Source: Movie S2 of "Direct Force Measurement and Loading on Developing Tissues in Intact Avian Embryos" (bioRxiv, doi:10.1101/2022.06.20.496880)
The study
The authors build a tissue force microscope, in which a thin vertical cantilever is inserted into a living chicken embryo cultured outside the egg and imaged from below. Bending of the cantilever reports the force from the tissue. To measure axis elongation, a small piece of aluminium foil (about 15 µm thick) is glued to the cantilever tip and inserted across the body axis.

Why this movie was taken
It is the foil-only control. The foil is connected directly to the holding chip, without the flexible cantilever. The embryo is wild type (embryos in the study are stage HH10-12), with no fluorescent marker stated; the images are greyscale. Single panel, dorsal view of the tail end, anterior to the left. Printed times are mm:ss, from 00:00 to 48:30, about 10 s per frame (calculated from the frame count). Scale bar 100 µm. The paper does not label structures in the frames; the dark, steep line right of centre is presumably the foil seen edge-on.

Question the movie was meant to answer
How does the position of a foil without a flexible cantilever behave over time in the embryo?

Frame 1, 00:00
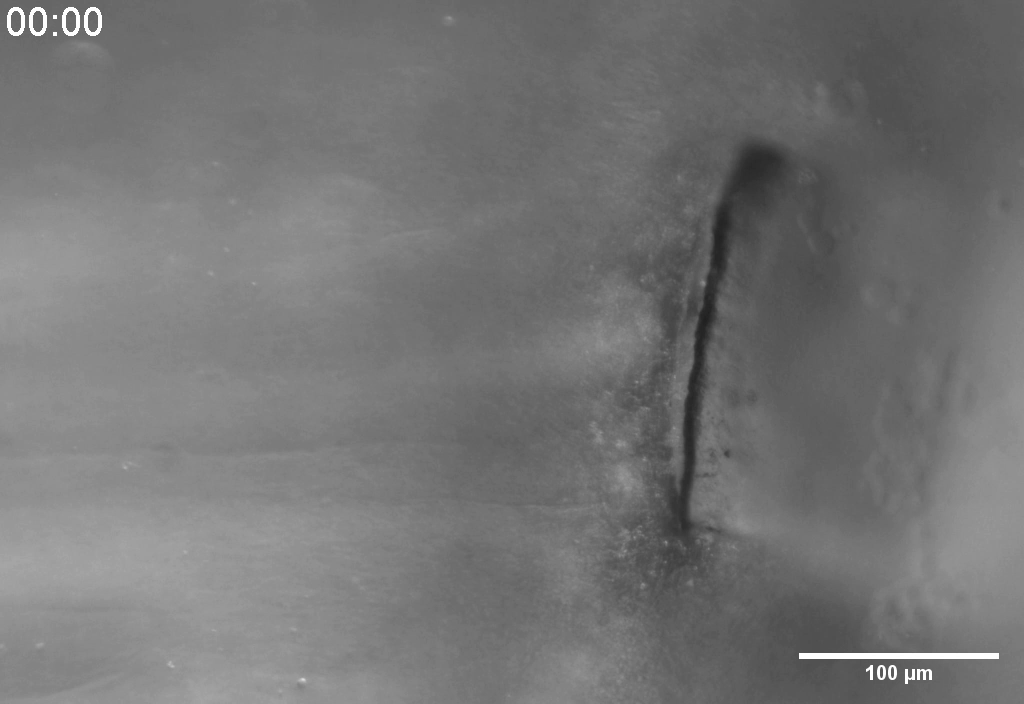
The tail end of this chicken embryo is the region where the body axis lengthens. In other work at these stages, progenitors near the tail bud feed cells into the neural tube, notochord and paired presomitic mesoderm. Cell motility in that mesoderm, highest posteriorly under FGF signalling, expands the tissue and squeezes the midline tissues, which extend and push the progenitor zone tailward. Cell rearrangement and matrix let the tissue flow slowly yet still bear stress.

The foil stands across that path as a barrier. On a flexible cantilever, its displacement would report the tissue's push; fixed directly to the chip, it should barely yield. The control therefore asks whether the foil stays put while tissue loads it, or whether the holder drifts.

At the start, the anterior tissue looks continuous and aligned along the axis, with faint lengthwise lines that are probably boundaries of the midline tissues. The foil cuts across this grain for nearly 200 µm. Granular material lines it, mainly on the anterior side and around one end, and is probably cells rounded up or damaged by insertion, though the embryo's normal granular, yolk-rich cells could contribute. A single frame cannot reveal elongation or force; it gives the starting position.

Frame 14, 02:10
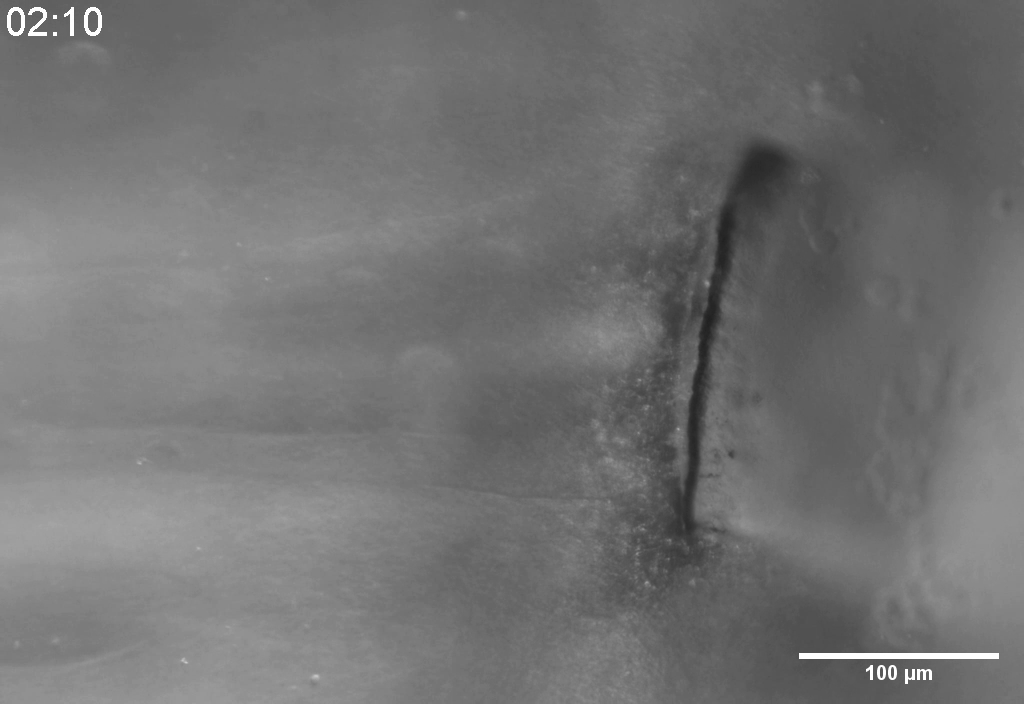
The anterior tissue is swinging about the foil and drifting tailward against it, while the foil itself yields very little. The lengthwise midline boundaries shift sideways by about 14 µm at the anterior end but only about 6 µm at 100 µm from the foil, and the faint texture between them moves with them. That texture also moves some 8 µm tailward anteriorly and about 2 µm near the foil, so the tissue in front of the barrier is shortening by a few micrometres, perhaps stored as elastic strain or relieved by cell rearrangement. Because many parallel features move together, a real sway or tilt of the axis is likelier than refocusing, though a change in tissue height could add to it.

Small particles across the anterior region shift about 6-7 µm tailward but only 1-3 µm sideways. They do not follow the tissue beneath, so they probably lie on its surface or in fluid.

Motion near 3-4 µm/min looks fast for elongation alone; settling after insertion is a likelier driver. The foil advances about 2 µm, the granules lining it about 1 µm, and the region behind less. That small advance could be give in the mount or vibration; it is not a force reading.

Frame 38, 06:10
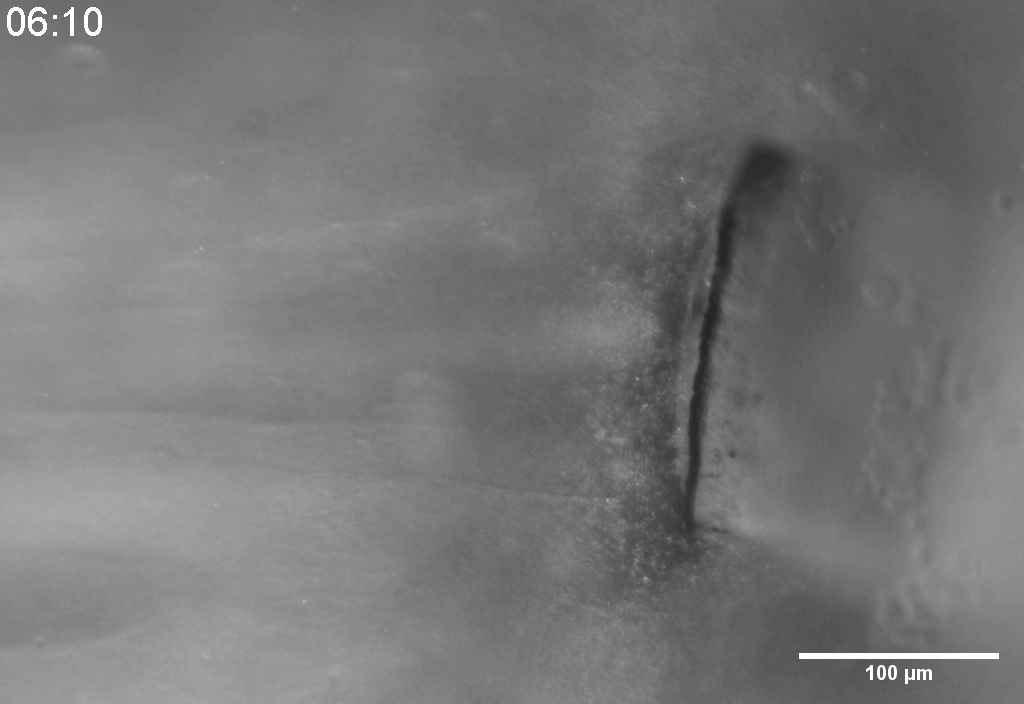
The tissue against the foil stays pinned while the axis in front of it finishes its swing. The midline boundaries move sideways by another 6 µm or so anteriorly and about 3 µm at 100 µm from the foil, nearly all of it before 04:00, and the tissue texture advances only 2-3 µm tailward. After about 05:30 the anterior tissue begins to slip back headward, which a passive sway or settling would allow but steady elongation would not.

The anterior particles behave differently: they advance 9-11 µm tailward, about 2.5 µm/min, nearly as one sheet and without the sideways swing. They are probably riding in surface fluid or a sliding layer, so their motion cannot be equated with elongation.

The foil ends within about 0.5 µm of where it was at 02:10, but in between it falls back almost 2 µm by about 03:00 and then recovers. Its early advance is therefore part of a wander lasting a minute or so, probably vibration of the preparation, rather than a yielding that then stopped. The granules lining it end about 1 µm farther from it. The tissue before the foil shows no clear crowding or buckling.

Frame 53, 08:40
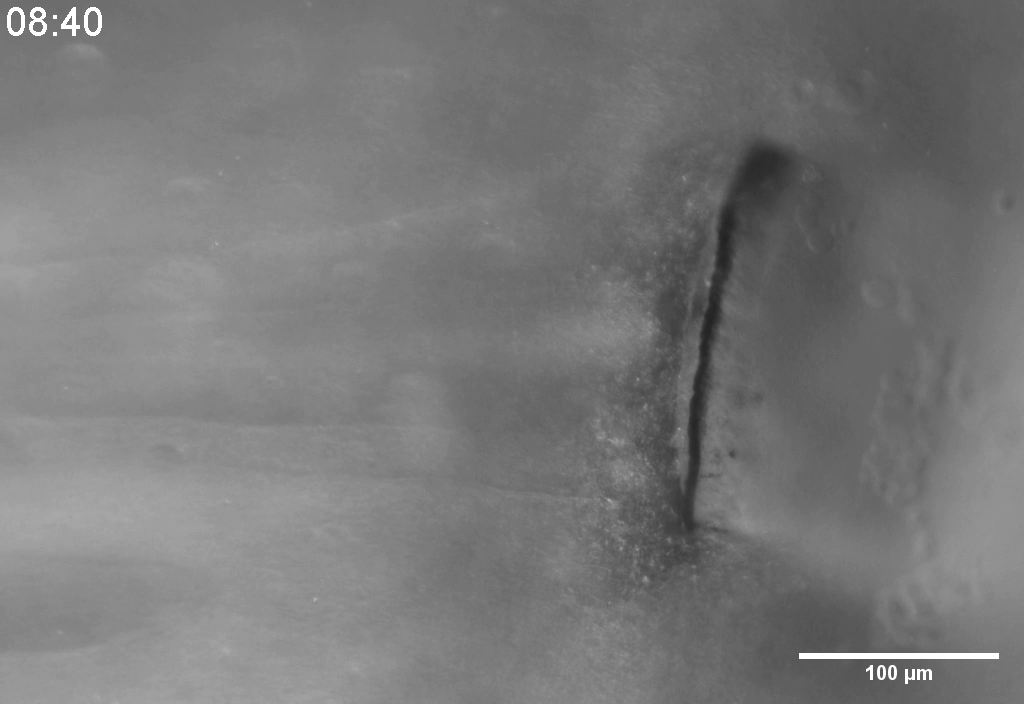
The foil and the tissue touching it stay locked together while the axis in front sways back. The foil shows no net displacement I can separate from measurement error over these 2.5 minutes, and the granules along it move with it to within about 0.1 µm. The anterior tissue, in contrast, slips about 2 µm headward and its midline boundaries return about 2 µm sideways, both fading toward the foil. The earlier swing is therefore partly undoing itself, as a pinned, elastic or settling axis would, and not accumulating as growth would.

Traceable anterior particles keep sliding the other way, mostly 5.5-7.5 µm tailward at 2.5-3 µm/min, with a slight drift to the side opposite the returning boundaries. Tissue and particles now move in opposite directions, which strongly supports separate layers, with the particles probably on a sliding surface layer or in fluid.

The tissue before the barrier shows no visible buckling or pile-up, so any compression is small or is being relaxed by cell rearrangement.

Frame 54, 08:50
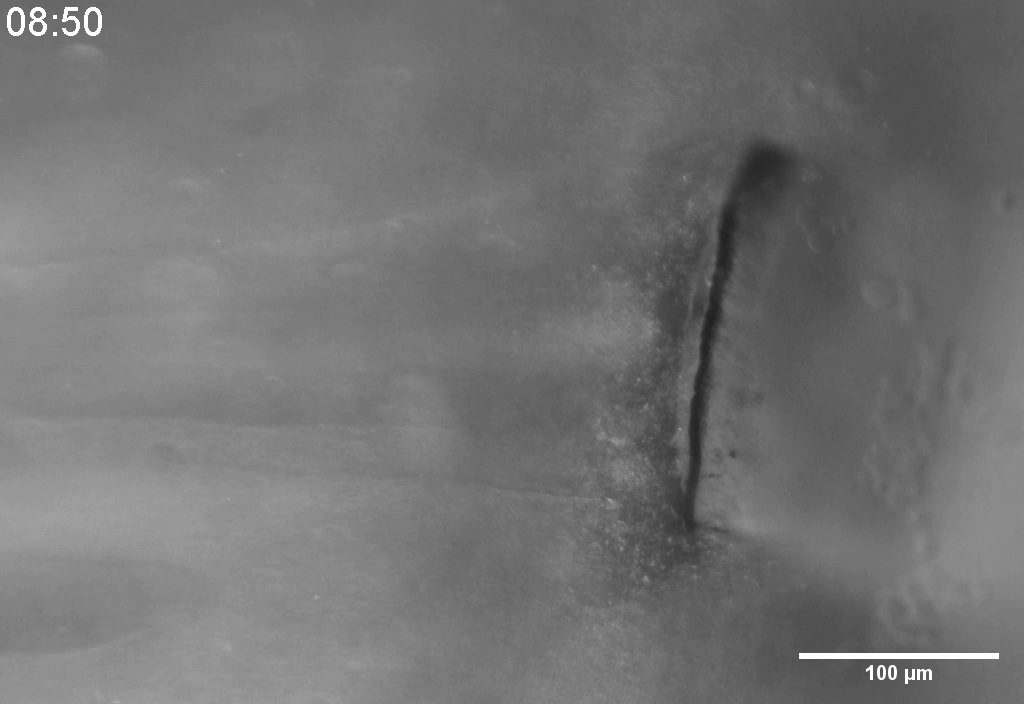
Nothing decisive happens in these ten seconds: the rigidly held foil, and the tissue and granules in contact with it, stay in place to within about half a micrometre. Anterior particles shift tailward by about 0.5-1 µm, which is consistent with continued sliding but too small to show a change in speed. They also step about 1-1.5 µm sideways together, while the tissue texture and the midline boundary beneath do not.

The whole field dims abruptly by about 5% at the same moment, and the rounded, probably cellular profiles behind the foil lose a little contrast. Because the tissue does not move with this, an illumination change is more likely than deformation, and it could also displace the image of particles lying out of focus. Elongating tissue would add very little strain in ten seconds, so this interval neither supports nor weakens the idea of a midline pinned at the foil.

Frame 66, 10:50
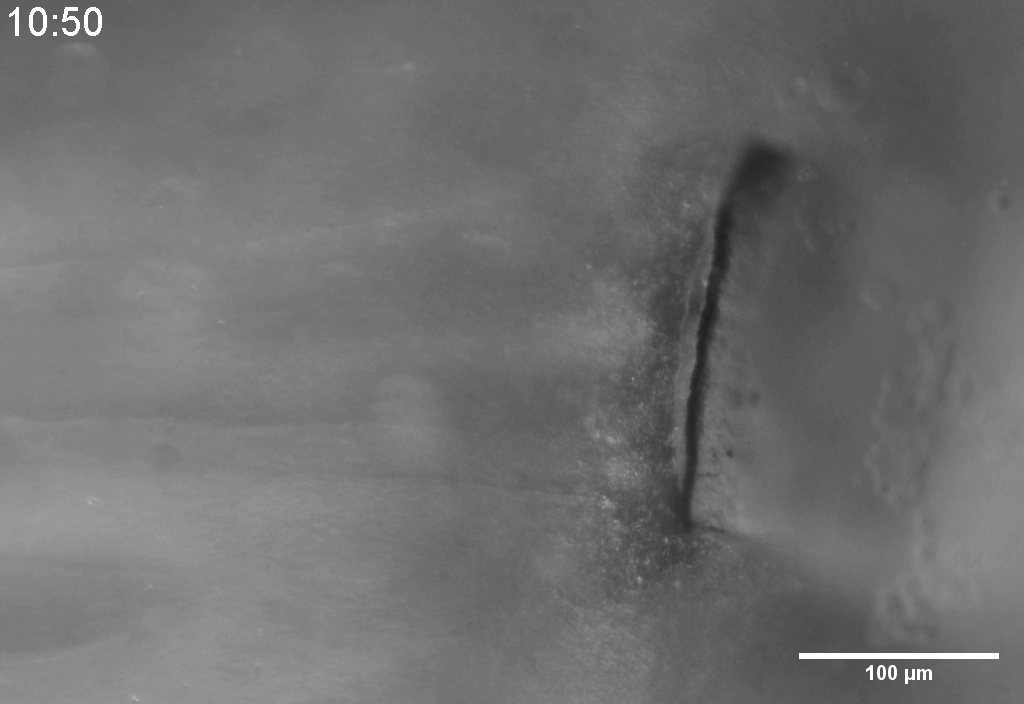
The foil and the tissue lining it edge headward together, against the direction elongation would push. Up to 10:10 the foil moves about 2.4 µm and the granules on its anterior side 2.5 µm, so nothing separates at the barrier. A shared shift of this kind is probably vibration or drift of the whole preparation; it gives no evidence of wound recoil or contraction.

The anterior midline slips a little farther headward and its boundaries come back about 2-3 µm sideways, so the axis is still swinging back from its early excursion.

At 10:20 the depth in view changes: the rounded cells behind the foil blur within ten seconds, a new set of particles appears over the anterior tissue, and the boundaries jump about 5 µm sideways at once. Displacements measured across that moment, including the apparent 1-2 µm of extra movement in the granules, cannot be read as tissue motion. I see no gap opening and no crowding.

My description of the foil as locked in place was too strong, since its position wanders by a couple of micrometres.

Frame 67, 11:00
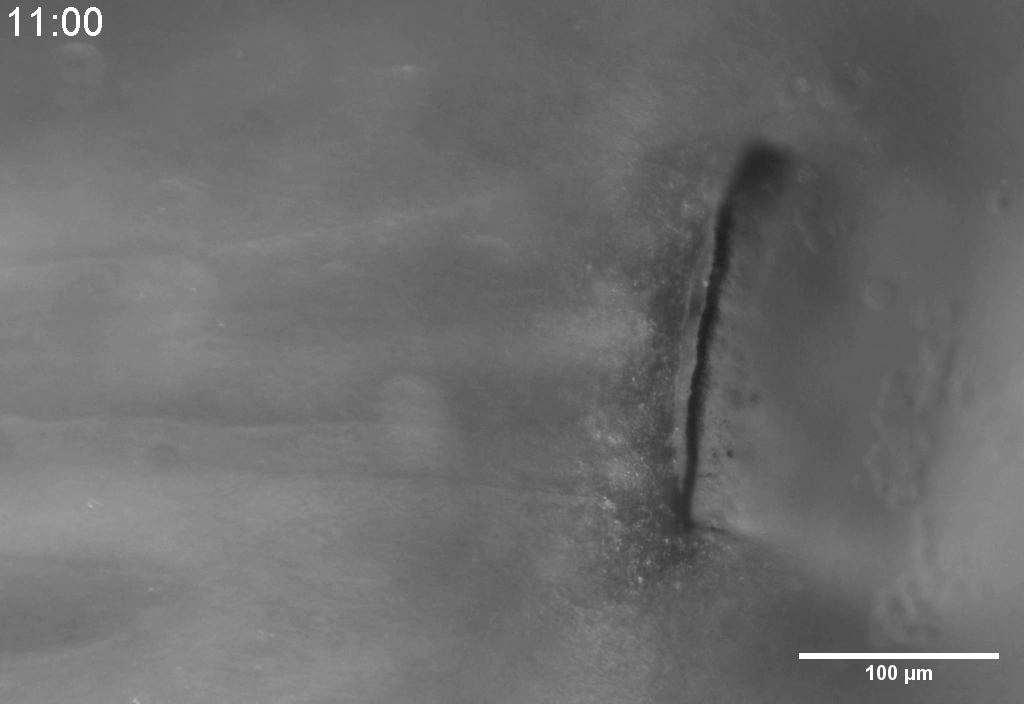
The tissue held against the foil does not measurably move in these ten seconds. The foil, the granules along it and the midline boundary that meets it all keep their positions to within about half a micrometre, and the foil's small shift of about 0.25 µm is tailward. The headward edging therefore does not visibly continue, as expected of a short-lived wander.

The scattered anterior particles shift together by about 1-1.5 µm to one side, with no clear tailward step, while the midline boundary does not follow. The field dims slightly at the same moment, as it did at 08:50 when the particles stepped to the opposite side. Particles lying above the focal plane would be displaced in the image by a change of illumination, so this step fits particles in overlying fluid or a loose surface layer but need not be real motion. Shading over the anterior tissue changes without movement, so deformation of the tissue is unlikely.

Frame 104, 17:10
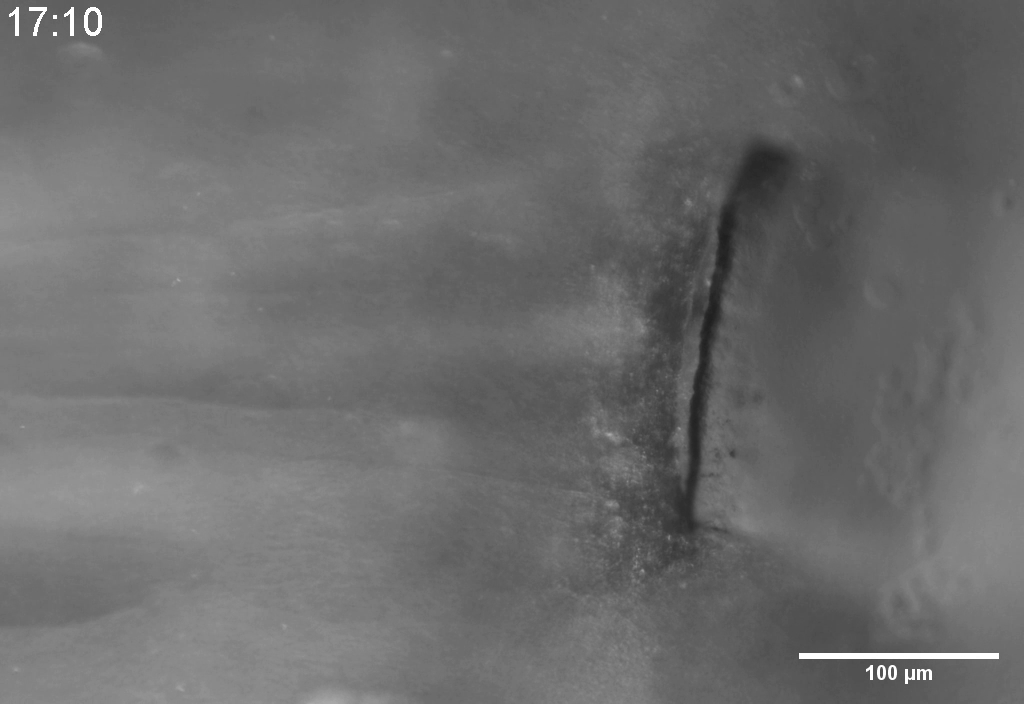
The axis in front of the foil swings sideways and tailward a second time while the foil and the tissue lining it stay nearly still. Over six minutes the foil and the speck behind it shift only about 1 µm tailward, and the granules lag by about 0.5 µm, with no visible gap or pile-up. The midline boundaries and the texture around them shift about 11-12 µm sideways at the anterior end, mostly before 14:00, and about 5 µm at 100 µm from the foil. The same tissue advances 6-9 µm tailward anteriorly and 1-2 µm near the barrier. This grading is what an axis pivoting and shortening slightly against a pinned end would show. It repeats the early swing, which later partly reversed, so passive sway or settling is likelier than elongation.

Anterior particles advance faster, about 19-23 µm tailward, a steady 3-4 µm/min. They move 6-8 µm to the same side, but mostly after 14:00, later than the tissue. Their different speed and timing still point to a separate, sliding layer.

A rounded shadow beside the midline stays put while both pass it, and is probably dirt in the light path. The control's near-constant foil position does not show that the tissue exerts no force, only that the mount does not yield to it.

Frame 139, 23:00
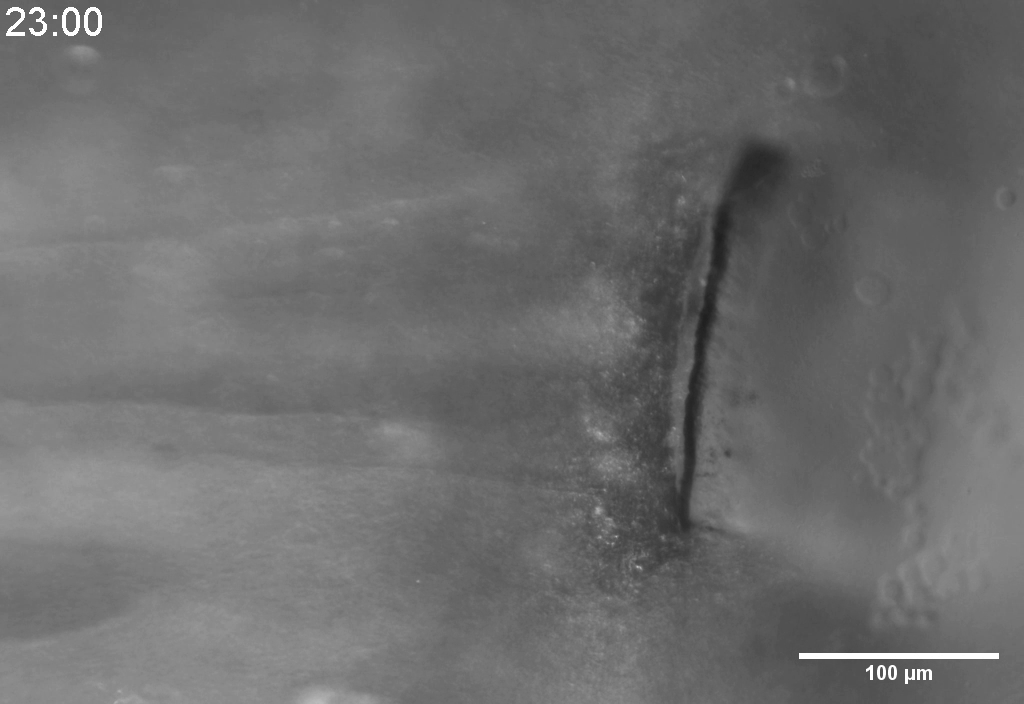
The tissue in front of the barrier settles headward, against the direction elongation would push it. Over nearly six minutes the foil itself moves about 2.4 µm headward, mostly in the first minute, as mount or whole-preparation drift would do. The granules facing it move about 3.4 µm, so they retreat only about 1 µm relative to the foil. That is small, but it is the same slow separation, roughly 0.15 µm/min, seen in several earlier intervals; recoil of cut, pre-stressed tissue, contraction at the wound margin or loss of damaged cells could each produce it.

The anterior tissue moves 3-5 µm headward in all, 1-2 µm more than the foil, and the midline boundary returns 3-4 µm sideways anteriorly and less near the foil. The second swing is thus partly undone, like the first.

Some anterior particles still slide tailward at about 2 µm/min, but most fade, while rounded cells or vesicles behind the foil sharpen. Tissue height or focus is therefore changing slowly, which also limits these measurements. No gap or pile-up develops.

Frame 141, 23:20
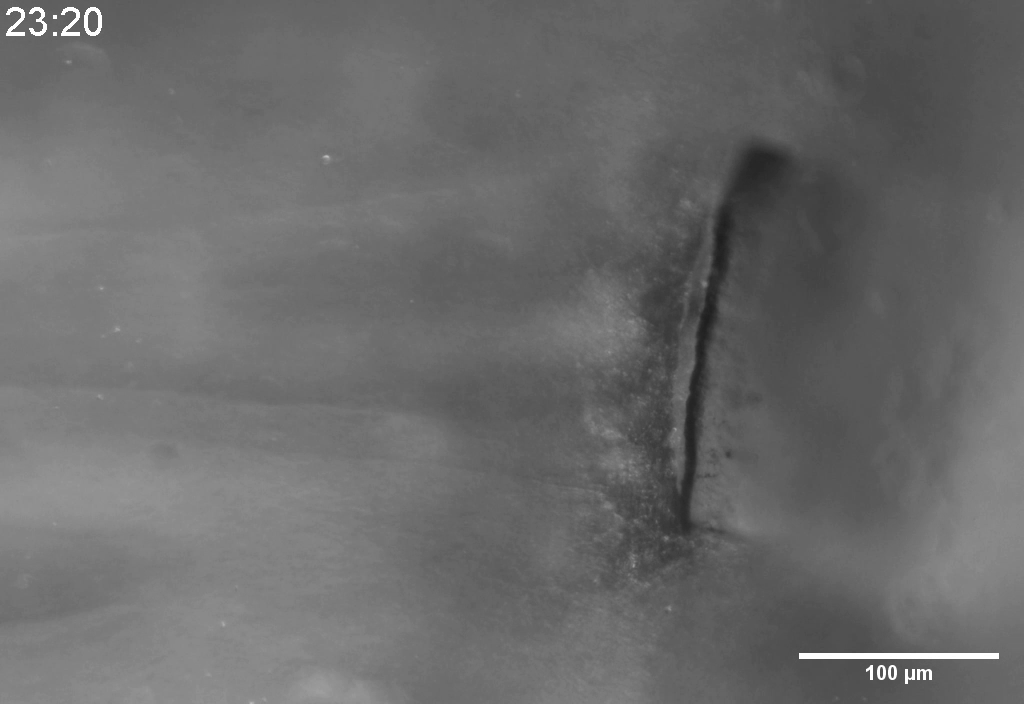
The embryo does not measurably advance on the barrier in these 20 seconds, but the depth being imaged changes relative to the tissue. The rounded cells or vesicles behind the foil have blurred away within ten seconds, while fine anterior particles sharpen. That loss is therefore not evidence of cells bursting or leaving. Refocusing is the simplest cause; a small rise or fall of the tissue is also possible, since the foil spans depth and would look similar either way. The foil and the speck behind it stay within about 1 µm, so the mount holds.

The midline boundary jumps sideways by about 12 µm anteriorly and 7 µm nearer the foil, then returns about 3 µm. That is too fast for cell rearrangement, and probably shows a boundary slanting through depth. It resembles the sudden step at 10:20 and warns that part of any boundary swing can be a depth effect. The earlier gradual swings differ, because they built up over minutes without such a loss of the cells behind the foil, and surrounding tissue texture moved with them. Granule positions across this jump cannot be compared.

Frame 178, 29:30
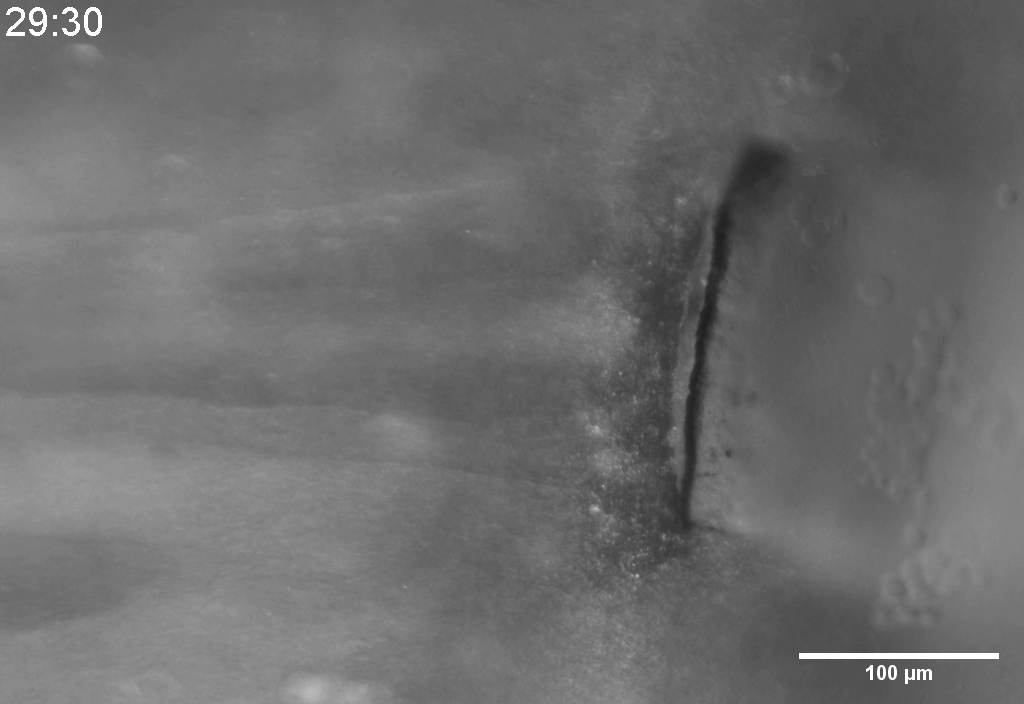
The embryo still does not displace the rigidly held foil. Over six minutes the foil and the speck behind it stay within about 1 µm, and no gap or pile-up opens along the barrier.

The rounded cells or vesicles behind the foil are visible again by 24:20 and then hold nearly the same pattern to 29:30. Their return in place confirms that their earlier disappearance was a change of focal depth, not bursting or migration. They also show that this posterior region is not being visibly carried tailward.

The midline boundary returns about 5 µm sideways anteriorly, mostly as those cells reappear, and then stays almost still, so its swing again tracks depth rather than bending. A pale patch beside it lies several micrometres farther headward, again mostly from the first minute. Granules facing the foil may edge headward by a few micrometres, but their changing appearance leaves this uncertain.

The steadiness fits a mount that does not yield; any tissue push remains unmeasured here, perhaps balanced by the mount or relaxed by rearrangement.

